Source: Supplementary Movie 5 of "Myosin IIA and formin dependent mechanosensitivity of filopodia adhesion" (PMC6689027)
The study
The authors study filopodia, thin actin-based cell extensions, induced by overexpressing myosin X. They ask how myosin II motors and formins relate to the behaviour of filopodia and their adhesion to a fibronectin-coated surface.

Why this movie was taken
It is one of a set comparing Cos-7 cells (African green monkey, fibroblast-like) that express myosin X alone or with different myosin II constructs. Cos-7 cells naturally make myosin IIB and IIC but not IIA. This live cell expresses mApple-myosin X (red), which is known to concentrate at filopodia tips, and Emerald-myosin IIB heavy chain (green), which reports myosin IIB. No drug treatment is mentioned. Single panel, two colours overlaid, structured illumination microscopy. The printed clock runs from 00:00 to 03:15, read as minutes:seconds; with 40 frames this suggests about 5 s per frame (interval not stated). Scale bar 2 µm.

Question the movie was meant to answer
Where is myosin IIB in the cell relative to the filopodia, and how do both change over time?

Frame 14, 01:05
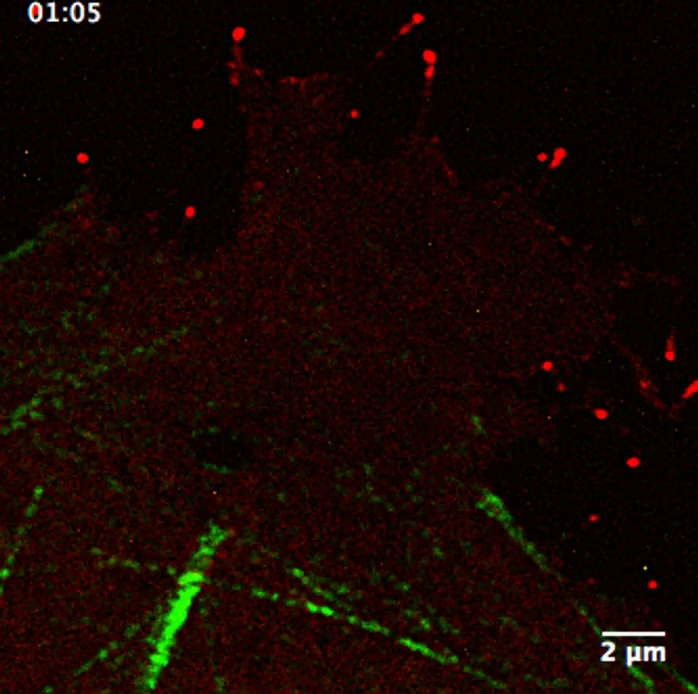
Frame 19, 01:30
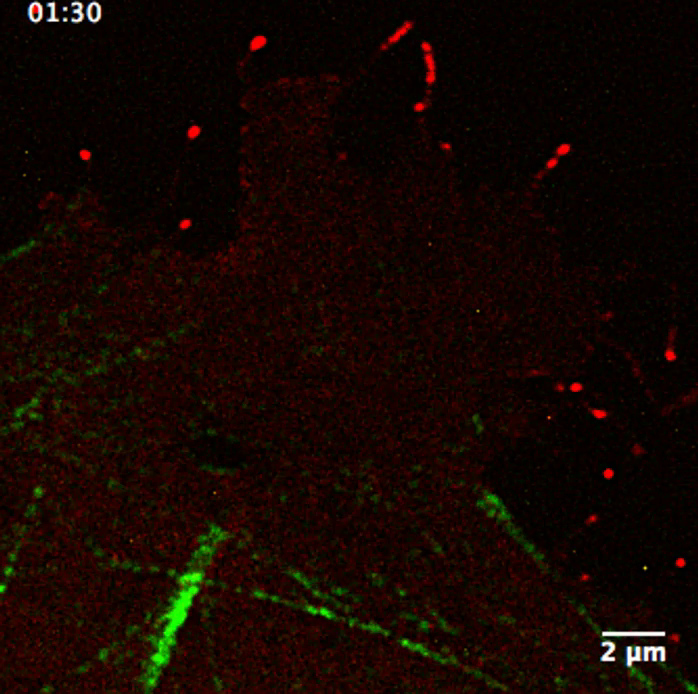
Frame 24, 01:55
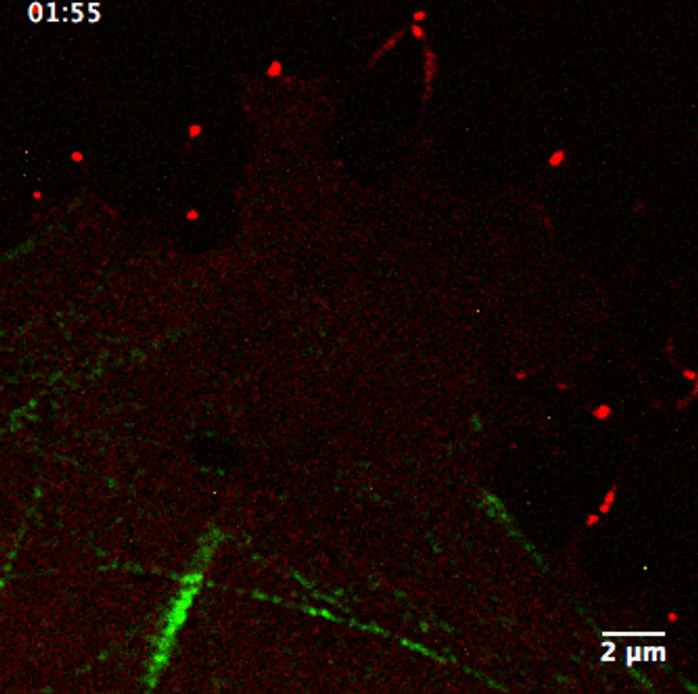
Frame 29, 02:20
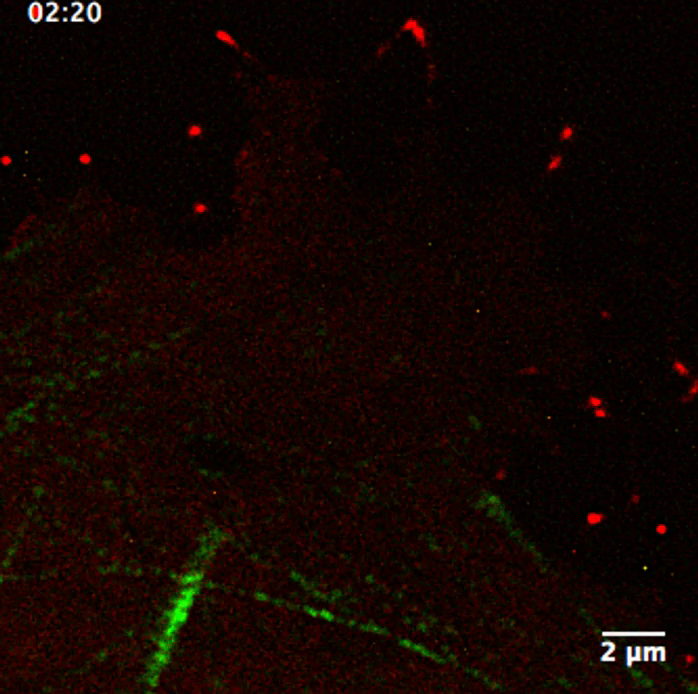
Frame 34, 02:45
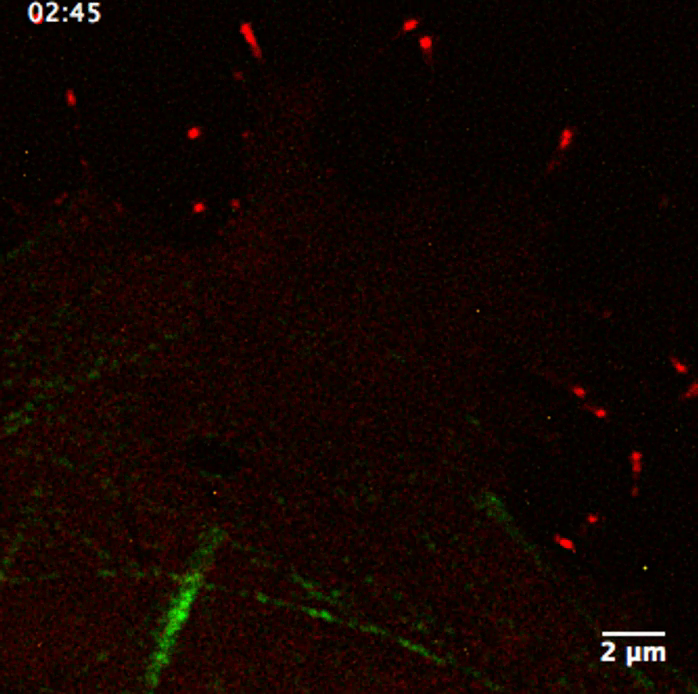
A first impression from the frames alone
A myosin X tip reappears at a site vacated about a minute earlier. Seen: a bright tip sits at one point from about 01:10 to 01:25. At 01:30 most of its myosin X leaves and a faint remnant stays until about 01:45, then is no longer clear. At 02:35 a bright tip with a streaked shaft appears within about 0.1-0.2 µm of the same point and stays near it to 03:15. The notes call this a streaked shaft appearing 'beyond' and do not link it to the old site. Inference: the remnant may be an adhesion, or a thin filopodium emptied of myosin X, that later recaptures or refills. Chance placement is possible, but other tips also return to earlier sites.

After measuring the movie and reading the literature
Filopodium keeps its bend; myosin X returns there
In one filopodium of one cell, a bright myosin X spot leaves a point and a bright patch comes back to almost the same point about a minute later, most likely because a thin filopodium stayed bent at that point all along and was not a vacated site found again.

Three decisive tests cannot be made with this movie: there is no adhesion marker, no actin or membrane label, and 5 s frames are too slow to follow the refill. What follows is one event in one cell.

The observation is real. A myosin X tip sits in front of the concave edge in frames 13-18. It moves away in frames 18-20, and similar signal appears along its path (27k at the site, then 20k beyond). A remnant 0.25 µm away fades by frame 22. For nine frames no bright spot is there: at most 1k against 22-27k. At frame 32 a bright patch appears 0.13 µm from the old place and remains to the end.

The meaning changes. The place lost its myosin X, but probably not its filopodium. A faint shaft runs from a base punctum to the site and bends there. It is above every empty-field control in 9 of 9 dark frames, and absent from the same path before the filopodium existed. Beyond the bend the shaft is weaker: 4 of 9 single frames, two narrowly. It also shows, weakly, when the other five frames are averaged (9.8 against at most 9.1 in controls). In frame 31 it lies where the frame-32 spots appear. So a thin filopodium emptied of myosin X, as the reader proposed, is supported; an adhesion is plausible but untested.

The refill is the weak point. It takes one frame and its source was not followed. The base loses too little to supply it in one step; total signal dips at frame 31 and recovers at 32, as if material were out of focus or moving. A free punctum that vanishes at frame 31 could have landed there, though it fits better as passing by. I give the same-filopodium reading about 75%.

Support from elsewhere is thin. Returns exceed shuffled positions in this movie, but mostly through swaying or flickering tips. Movie 4 shows no excess at the usable threshold, Movie 6 no returns, and Movie 1 is too slow. In Movie 6, with actin labelled, one paused tip is followed by a bent extension, with actin through the bend; myosin X did not gather there again while watched. That supports a lasting bend and speaks against return as a rule.

The paper does not describe the event; Figs 1i and 2e-f show the experiment without it. He et al. 2017 describe, in Cos-7 cells, a second extension at a sharp angle with vinculin and integrin at the bend. What is left as new is one return of myosin X to such a bend.

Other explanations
1. Another filopodium's tip landed there (15-20%). For: a free punctum at (659,514) in frame 30 is almost gone at 31, just before the refill. Against: a faint spot at (651,501) in frame 31 and a bright one at (618,496) in frame 33 fit it passing by at its earlier speed. Identities in frames 30-33 are uncertain.
2. Chance return to an unmarked place (under 5%). Against: the shaft spans the gap. 5 of 38 new stays were returns against 1.9 expected (p = 0.017), or 3 of 21 against 0.63 (0 of 60 shuffles as high). This is weak support: of the five, the traces at (379,53), (425,42) and (237,77) show flicker or gradual change more than a clean empty-and-refill; (186,220) looks like a tip swaying away and back.
3. Focus loss alone (about 3%). Against: the spot is tracked away while the neighbour at (592,519) stays bright. It could explain the dim distal part in frames 28-31.
4. A free adhesion that captures a new filopodium (about 5%). Against: the shaft to the site is never lost in the dark frames.
5. Refill from the base, within the main explanation (about 15%). The base falls only from 39.3k to 37.5k while the site gains 24k.

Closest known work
PMC5651867 (He et al. 2017, Sci Rep; opened by passages; its figures and videos not seen). Same: Cos-7 cells, myosin X expression, tip pauses, second extension at a sharp angle, long filopodia bent midway; vinculin, Arp2/3 and integrin-beta1 at the bend. Left as new: the bend loses its bright myosin X for about a minute and then has it again, once.
PMC6689027 (source; opened): retrograde patches and kinks, not this event.
PMC6345628 (opened by keyword, only references matched): by its abstract, maps tip and shaft proteins in myosin X filopodia.
PMC4167701, PMC8456781, PMC8960877 (abstracts only): shaft adhesions; active integrin at myosin X tips; filopodia that twist and buckle.

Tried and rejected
- Straight-line shaft means: marginal in several frames and near background for the distal part; the shaft curves, so replaced by a best-path measure.
- First best-path version ended inside bright puncta; a check shortens the ends, a check adds controls from before the filopodium existed.
- First revisit test (8 of 42 against 1.9) included noisy cell-edge detections; superseded by a check.
- Revisit test in other movies: Movie 3 gave 10 of 36 and 6 of 13, but the five sites traced mostly show flicker or drift around the threshold. Movie 4 at the low threshold is swamped by cell-body detections (92 returns, null 91.5); at the high threshold 5 of 49 against 3.8 (p = 0.32), no excess. Movie 6: 0 of 14 and 0 of 10.
- Flux budget for the refill source: inconclusive.
- Checks (no output) and 38 (error) not used.

